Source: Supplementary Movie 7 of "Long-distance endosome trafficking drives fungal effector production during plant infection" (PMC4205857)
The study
The authors ask how the tip of a long fungal cell (hypha) could communicate with its distant nucleus during infection of maize, and whether early endosomes and signalling kinases play any part.

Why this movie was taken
To image a kinase of the MAPK module, Crk1, together with early endosomes in one living hypha. The strain (AB33 background) forms hyphae in liquid culture; no plant is present. Crk1 is tagged at its own gene with triple GFP; mCherry-Rab5a marks early endosomes. Three panels show the same stretch of hypha: Rab5a (left, grey), Crk1 (middle, grey) and the merge (right, Rab5a red, Crk1 green). The matching figure was recorded in a photo-bleached region, and this movie probably was too. The arrow labelled Tip shows that the hyphal tip lies towards the top. Open yellow arrowheads are the authors' marks. The clock runs from 00.000 to 04.519, apparently seconds, over 22 frames (about 0.2 s apart). The bar is labelled 3, presumably µm.

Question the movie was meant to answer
Where is the Crk1 signal relative to early endosomes over time, and does either signal change position?

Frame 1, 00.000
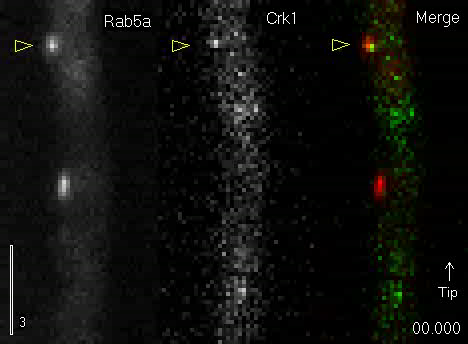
This hypha is a long tube in which early endosomes, marked by mCherry-Rab5a, serve as mobile carriers. Earlier work in *U. maydis* showed that kinesin-3 and dynein haul them in both directions along microtubules, at around 2 µm per second, far faster than diffusion could carry a protein over such distances. Crk1 belongs to a MAPK module that helps control the fungus's pathogenic programme, so the experiment asks whether this kinase rides endosomes between the tip and the distant nucleus. With three GFPs on Crk1 expressed from its own gene, few molecules are expected, and bleaching the existing pool would probably make any Crk1 newly entering this stretch easier to see.

At the start, two endosomes lie along one side of the hypha, nearly 5 µm apart. The one nearer the tip carries a compact Crk1 signal that overlaps Rab5a with a slight offset, perhaps because it moved between exposures if the channels were taken in turn. The other is elongated along the hyphal axis, possibly by motion, and has no distinct Crk1 spot. Much of the Crk1 signal is spread through the cytoplasm, where bright pixels without Rab5a warn that noise could mimic a spot. Whether Crk1 is truly bound to the endosome depends on the pair moving together, which one frame cannot show.

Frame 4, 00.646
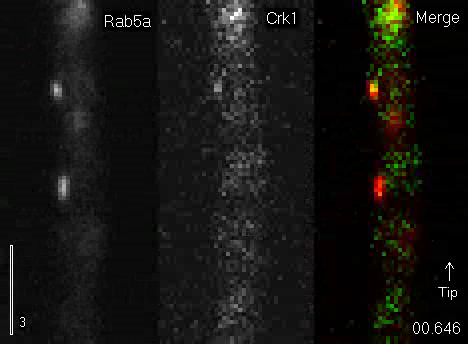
The endosome carrying Crk1 is now being hauled away from the tip, and the kinase goes with it. It covers about 1.5 µm in 0.65 s without an obvious pause, roughly 2.3 µm per second. That is motor speed, and the straight, one-way path argues against diffusion. Crk1 stays on the Rab5a spot in each frame, so chance overlap with noise is now unlikely and the kinase is probably attached. Dynein would drive this run if the microtubule plus ends face the tip, but kinesin-3 could do so on an oppositely oriented microtubule.

The second endosome barely moves and still lacks a distinct Crk1 spot, so endosomes here differ in both motility and detectable cargo. Its unchanged length makes the earlier suggestion of motion blur unlikely; it may be a tubule or two adjacent endosomes. A blurred Crk1 patch has entered at the tipward end of this stretch together with blurred Rab5a. It may be one or more out-of-focus endosomes that also carry kinase, or unbleached cytoplasm moving in.

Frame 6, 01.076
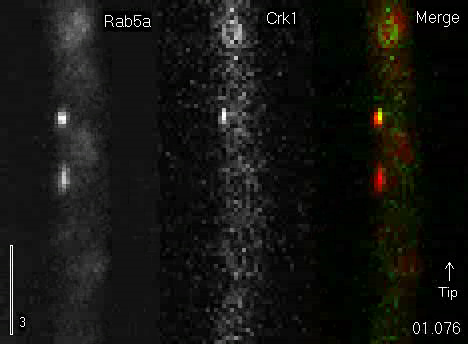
The motor-driven run continues: the Crk1-carrying endosome moves about another 1 µm away from the tip in 0.43 s, around 2.2 µm per second with no visible pause. Crk1 remains on it at each time point, so shared transport is now the simplest explanation. The kinase signal sits slightly tipward of Rab5a, as expected if Crk1 was imaged just before Rab5a. Its clearer spot need not mean more kinase was loaded, because display contrast changes too.

The second endosome holds still, then shifts roughly 0.3 µm tipward. That may be the start of an opposite run or only a jiggle, and it still has no distinct Crk1 spot. A blurred Rab5a structure nearer the middle of the hypha runs about 0.8 to 1 µm ahead of the carrier at a similar 2 µm per second, probably an out-of-focus endosome on another track.

The blurred Crk1 patch at the tipward end is moving too: it and the blurred Rab5a over it both shift about 0.6 µm away from the tip. Shared motion favours out-of-focus endosomes carrying Crk1, although cytoplasm moving as a block could look similar.

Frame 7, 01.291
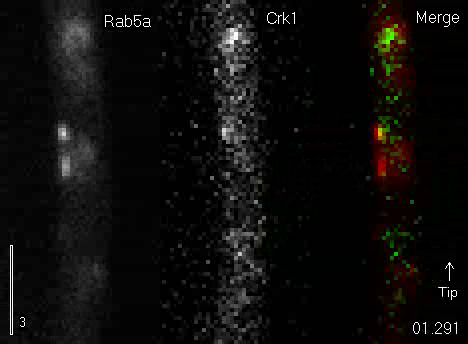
The two endosomes are now being driven toward each other. The second one has begun a real run toward the tip, covering about 0.45 µm in 0.22 s, or roughly 2 µm per second. Its earlier 0.3 µm shift was therefore probably the start of this run and not a jiggle. The Crk1-carrying endosome keeps moving away from the tip at a similar speed, so the gap between them shrinks from about 2 to 1.1 µm. Opposite runs along the same side of the hypha fit kinesin-3 and dynein working on one microtubule, or on neighbouring tracks in a bundle; the tracks are not labelled, so this remains a guess.

Crk1 still sits on its endosome after this further step, though it stands out less from the cytoplasmic signal. The tipward-moving endosome still shows no Crk1 spot above noise, so starting to move does not require detectable kinase. The blurred Crk1 patch nearer the tip still overlaps blurred Rab5a, and both edge 0.1 to 0.25 µm farther from the tip. Their continued joint motion, now slower, again fits out-of-focus endosomes with kinase aboard.

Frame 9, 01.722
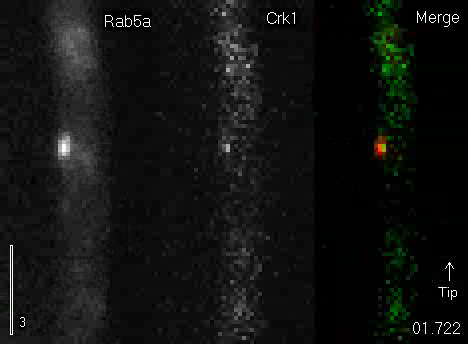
The two endosomes have met. The gap between them closes within about 0.2 s, leaving first one elongated Rab5a signal and then a single compact spot, with no separate endosome on either side of it along their path. They may be passing on neighbouring microtubules, halted by collision on a shared track, tethered, or fusing; at this resolution, two endosomes a few hundred nanometres apart look like one. The stronger Rab5a spot fits two overlapping membranes, but display contrast changes too. Whether two spots re-emerge will help separate these possibilities.

Crk1 stays with the joined spot, so the encounter does not visibly strip the kinase from its carrier. The Crk1 signal advances about 0.35 µm away from the tip, then less than 0.2 µm in the next step. The blurred Rab5a structure beside them, which had been running ahead of the carrier, also appears to slow here. Opposing motors or local crowding by all three membranes could hold them up.

The tipward Crk1 patch and the blurred Rab5a over it spread along the hypha together, as if more than one out-of-focus membrane were present.

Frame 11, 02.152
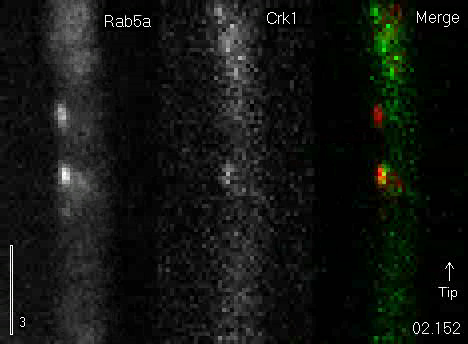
The two endosomes have passed each other and separate again as two Rab5a spots, so they did not stay fused or tethered, although a brief kiss can't be excluded. The gap opens to about 0.9 µm, then 2 µm. One endosome runs toward the tip at about 2.5 µm per second; the other heads away at about 2.2, so the slowing at the encounter was momentary. Both keep their original headings, which fits passing on neighbouring microtubules or side-stepping on a shared one. A double reversal would require Crk1 to switch carriers.

Crk1 leaves only with the endosome moving away from the tip, while the tipward one shows no spot above noise. The kinase therefore stays with its carrier through a close encounter, with no detectable sharing, which argues for stable attachment.

Crk1 briefly led Rab5a by about 0.15 µm before the two overlapped again, which weakens my earlier explanation that exposure order set their offset.

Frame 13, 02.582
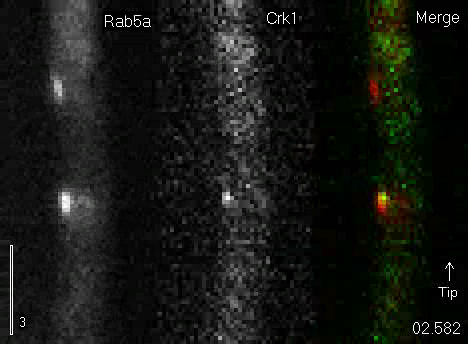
The two endosomes keep running apart after their encounter, and Crk1 travels only with the one leaving the tip. That carrier covers about 0.9 µm in 0.43 s, roughly 2.2 µm per second, while its partner goes about as far toward the tip with still no Crk1 spot above noise. The gap widens from about 2 to 3.8 µm without a pause, so nothing holds them together and their motors have fully recovered.

Crk1 has now ridden about 5 µm on one endosome as a compact spot. Free kinase could diffuse that far in a few seconds, but it would spread out and have no heading. Over the tens of micrometres to a distant nucleus, diffusion time rises with distance squared, so motor transport would gain a clear advantage.

The blurred Rab5a structure that had been running ahead of the carrier is now being caught up, and the two come nearly level. It is therefore probably a separate, out-of-focus endosome on a neighbouring track and not membrane attached to the carrier. It carries no distinct Crk1 signal.

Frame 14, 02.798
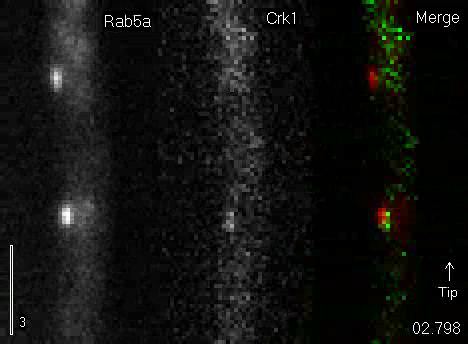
The opposing runs continue: the Crk1 carrier moves about 0.45 µm farther from the tip in 0.22 s, near 2 µm per second, and its partner goes roughly 0.35 µm tipward. Their separation reaches about 4.6 µm. The tipward endosome may be slightly slower, but one step can't establish that, and it still has no Crk1 spot above noise.

Crk1 remains with its carrier, though its spot is dimmer and drawn out over a few pixels. It now lies slightly ahead of the Rab5a centre, having lagged just before. With so few kinase molecules, photon noise and bleaching could produce both changes, so they don't show release; a kinase cluster on one side of a rolling endosome is another possibility. Because the offset reverses while the heading does not, a fixed exposure delay cannot be its whole cause.

The blurred Rab5a structure beside the carrier no longer leads and may now lag slightly. A neighbour that first leads and is then overtaken behaves as a separate endosome moving a little more slowly.

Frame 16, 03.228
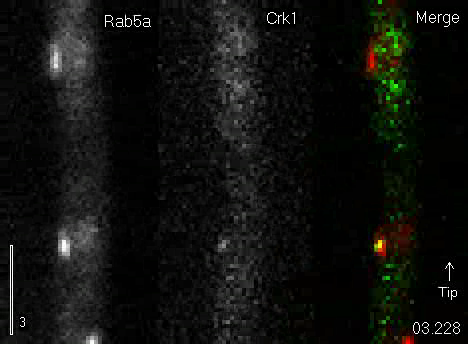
Motors keep hauling the Crk1 carrier away from the tip, about 1 µm in 0.43 s (near 2.3 µm per second), with the kinase still aboard. Its Crk1 spot sharpens again and then fades but still overlaps Rab5a, so the earlier dimming was probably photon noise from a few molecules, not release.

The tipward endosome now looks slower than its former partner: it covers about 0.65 µm, roughly 1.5 µm per second over two steps, and its signal is stretched along the hypha. A weaker motor pull or crowding near other membranes could explain this. The endosomes are now about 6 µm apart.

The blurred Rab5a structure trails the carrier by more than before, which strengthens the case for a separate, slower endosome.

Another endosome appears at the nuclear-side edge, along the opposite flank of the hypha. It was absent 0.2 s earlier, so it is probably arriving on a tipward run; it shows no clear Crk1, but it is only partly in view.

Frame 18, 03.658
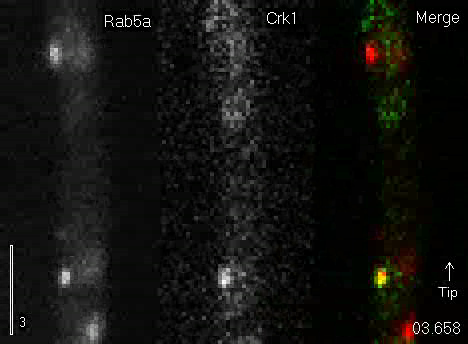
The motors on the two former partners now behave very differently. The Crk1 carrier runs on, about 1 µm farther from the tip in 0.43 s (near 2.3 µm per second), while the tipward endosome slows almost to a stall, advancing 0.2 to 0.35 µm, most of it in the first step. In the second step its front stays put as its rear draws in, turning the stretched Rab5a signal more compact. It may have lost motor engagement or met an obstruction, perhaps the blurred Rab5a membranes beside it.

The Crk1 spot is strong again and stays with Rab5a, which supports noise over release; the recovery need not mean new loading, because contrast also changes.

The endosome on the opposite flank is now fully in view, confirming tipward entry, though it slows after its first step. It has no distinct Crk1 spot, so among the endosomes in focus detectable kinase still marks just one.

The blurred Rab5a structure now trails the carrier by roughly 0.5 µm and roughly keeps pace with it. Having earlier led the carrier, it is still best read as a separate endosome moved at a similar speed.

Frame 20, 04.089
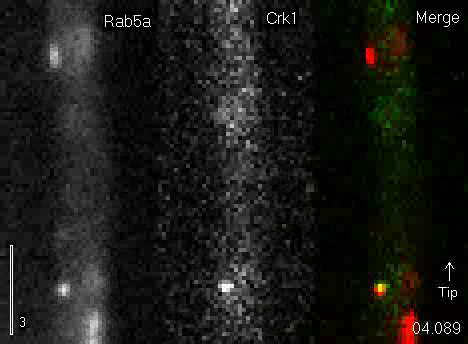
The Crk1 carrier is losing its motor drive: after its long run at over 2 µm per second, it advances about 0.3 µm away from the tip and then about 0.1 µm, nearly a stall. Motor detachment, pulling by opposing motors or crowding ahead could each do this. Whether the pause ends in resumption or reversal isn't yet shown. Crk1 slows with Rab5a and stays a compact spot on it, so kinase position follows the carrier through a halt as well as a run, and stopping does not visibly release it.

The blurred Rab5a structure beside it keeps moving away from the tip, narrowing its lag from about 0.5 to 0.3 µm as the carrier slows. This independent motion is further evidence that it is a separate endosome.

The former partner remains stalled, with only a small backward jiggle. The opposite-flank endosome creeps tipward about 0.2 µm as its Rab5a signal lengthens, from membrane stretching or a second endosome arriving behind it. Neither has a distinct Crk1 spot.

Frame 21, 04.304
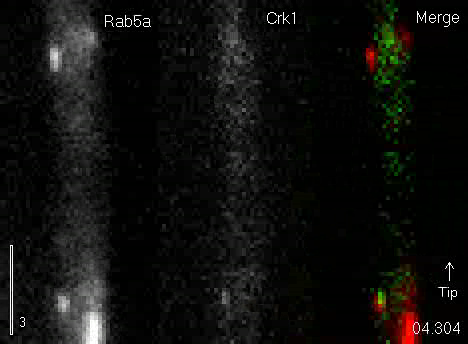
The pause ends in resumption: motors pull the Crk1 carrier away from the tip again, about 0.45 µm in 0.22 s, back near 2.2 µm per second and on its old heading. A brief stall with no reversal suggests that the same motor type lost its grip momentarily or passed a local obstruction, and that opposing motors did not take over.

Crk1 resumes with Rab5a, so the kinase has now followed its carrier through run, halt and restart. Its spot is fainter, even relative to the cytoplasm, drawn out along the hypha and slightly tipward of Rab5a. Smearing during the exposure could contribute, but the spot was strong during an earlier fast run, so photon noise probably matters too; release isn't shown.

The former partner and the opposite-flank endosome stay nearly in place, still without distinct Crk1 spots. The carrier restarts alone, so its motility is controlled locally and isn't set by bulk cytoplasmic flow.

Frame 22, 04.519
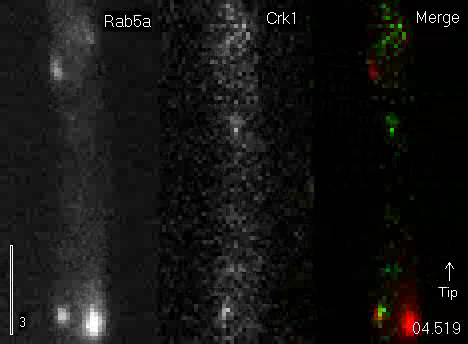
Motors keep driving the restarted Crk1 carrier away from the tip, about 0.4 µm in 0.22 s (near 2 µm per second), so the restart holds for a second step. The Crk1 spot is compact and clear again, overlapping Rab5a just on its tipward side, so its previous fading was probably noise and not release.

The former partner shifts about 0.45 µm away from the tip, near 2 µm per second, its Rab5a signal dimmer. A motor-speed step after a stall looks like the start of a reversal. In *U. maydis*, endosomes usually pause before dynein binds and starts a run away from the tip (PMC4148197), which would fit, but one step can't prove it and dynein is not labelled. The opposite-flank endosome becomes compact as its rear draws in, while its front barely advances. A brief Crk1 spot in mid-hypha has no distinct Rab5a partner and lasts one frame, so noise is likely.

By the movie's end, one endosome has carried Crk1 about 9 µm through an encounter, a halt and a restart. That supports long-range kinase transport, but shows neither delivery to the nucleus nor signalling activity.

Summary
In this hypha, early endosomes marked by Rab5a act as motor-driven carriers, and one of them clearly takes the kinase Crk1 with it. From 00.000, that endosome runs away from the tip at about 2.2 µm per second. A second endosome, with no detectable Crk1, first barely moves, then runs tipward from about 1.1 s. The two meet around 1.5–1.7 s, merge optically, and separate by 1.937. Crk1 continues only with the endosome leaving the tip, most simply its original carrier. That carrier nearly stalls around 4.0 s, restarts by 4.304, and ends about 9 µm from its starting point. Its former partner stalls at about 3.6 s and slips back about 0.6 µm by the end, mostly in the last step. A third endosome enters from about 3.2 s, without distinct Crk1. A blurred, out-of-focus Rab5a structure first leads the carrier and is then overtaken, again without distinct Crk1. Near the tipward end, a blurred Crk1 patch and blurred Rab5a drift together about 1 µm away from the tip (0.65–1.5 s). Known kinesin-3 and dynein transport along microtubules (PMC4148197) explains the fast runs, but neither motors nor tracks are labelled here. Much Crk1 stays spread through the cytoplasm.

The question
Crk1 occupies a compact spot on one moving endosome and a diffuse cytoplasmic pool, with a blurred patch that probably marks other, out-of-focus endosomes. The spot and its Rab5a carrier change position together, away from the tip. The movie answers this clearly for that endosome: they overlap in all 22 frames, and the halt at 4.089 and restart at 4.304 add support. Small offsets and fading are compatible with noise and imaging delay. For endosomes generally the answer is partial: one hypha, with no Crk1 above background on the other two clear endosomes. In the study's movie of an invading hypha, the authors' arrowheads follow Crk1 spots moving inside the plant, but no endosome marker is shown there. This movie doesn't show loading, release, arrival at a nucleus, kinase activity or any need for transport in infection.

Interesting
1. Only one of three in-focus endosomes carries detectable Crk1: its spot is about three times brighter than the nearby background, whereas the others average within a tenth of theirs. Carriers may be specialised, or the others may hold too few molecules or bleached ones. The blurred tipward patch suggests that this carrier isn't unique, but moving cytoplasm isn't excluded. The difference in signal is fairly certain, its cause is not. Counting Crk1 per endosome by heading across many hyphae, with and without bleaching, would test this.

2. Crk1 shows no detectable sharing when endosomes meet (1.5–2.2 s). It may be stably anchored. Confidence is moderate, because a double reversal with cargo exchange isn't excluded. Tagging individual endosomes by photoactivation, or bleaching Crk1 on one carrier, would follow identity and exchange.

3. The carrier stalls and restarts on its heading, whereas its former partner stalls and then steps back at about motor speed. Motor control may be local to each endosome, or crowding may differ. In *U. maydis*, endosomes usually pause before dynein binds (PMC4148197), which would fit the partner. The motions are clear, but whether the last step is a lasting reversal is uncertain. Longer imaging with labelled microtubules and dynein, plus conditional kinesin-3 or dynein mutants, would separate these.

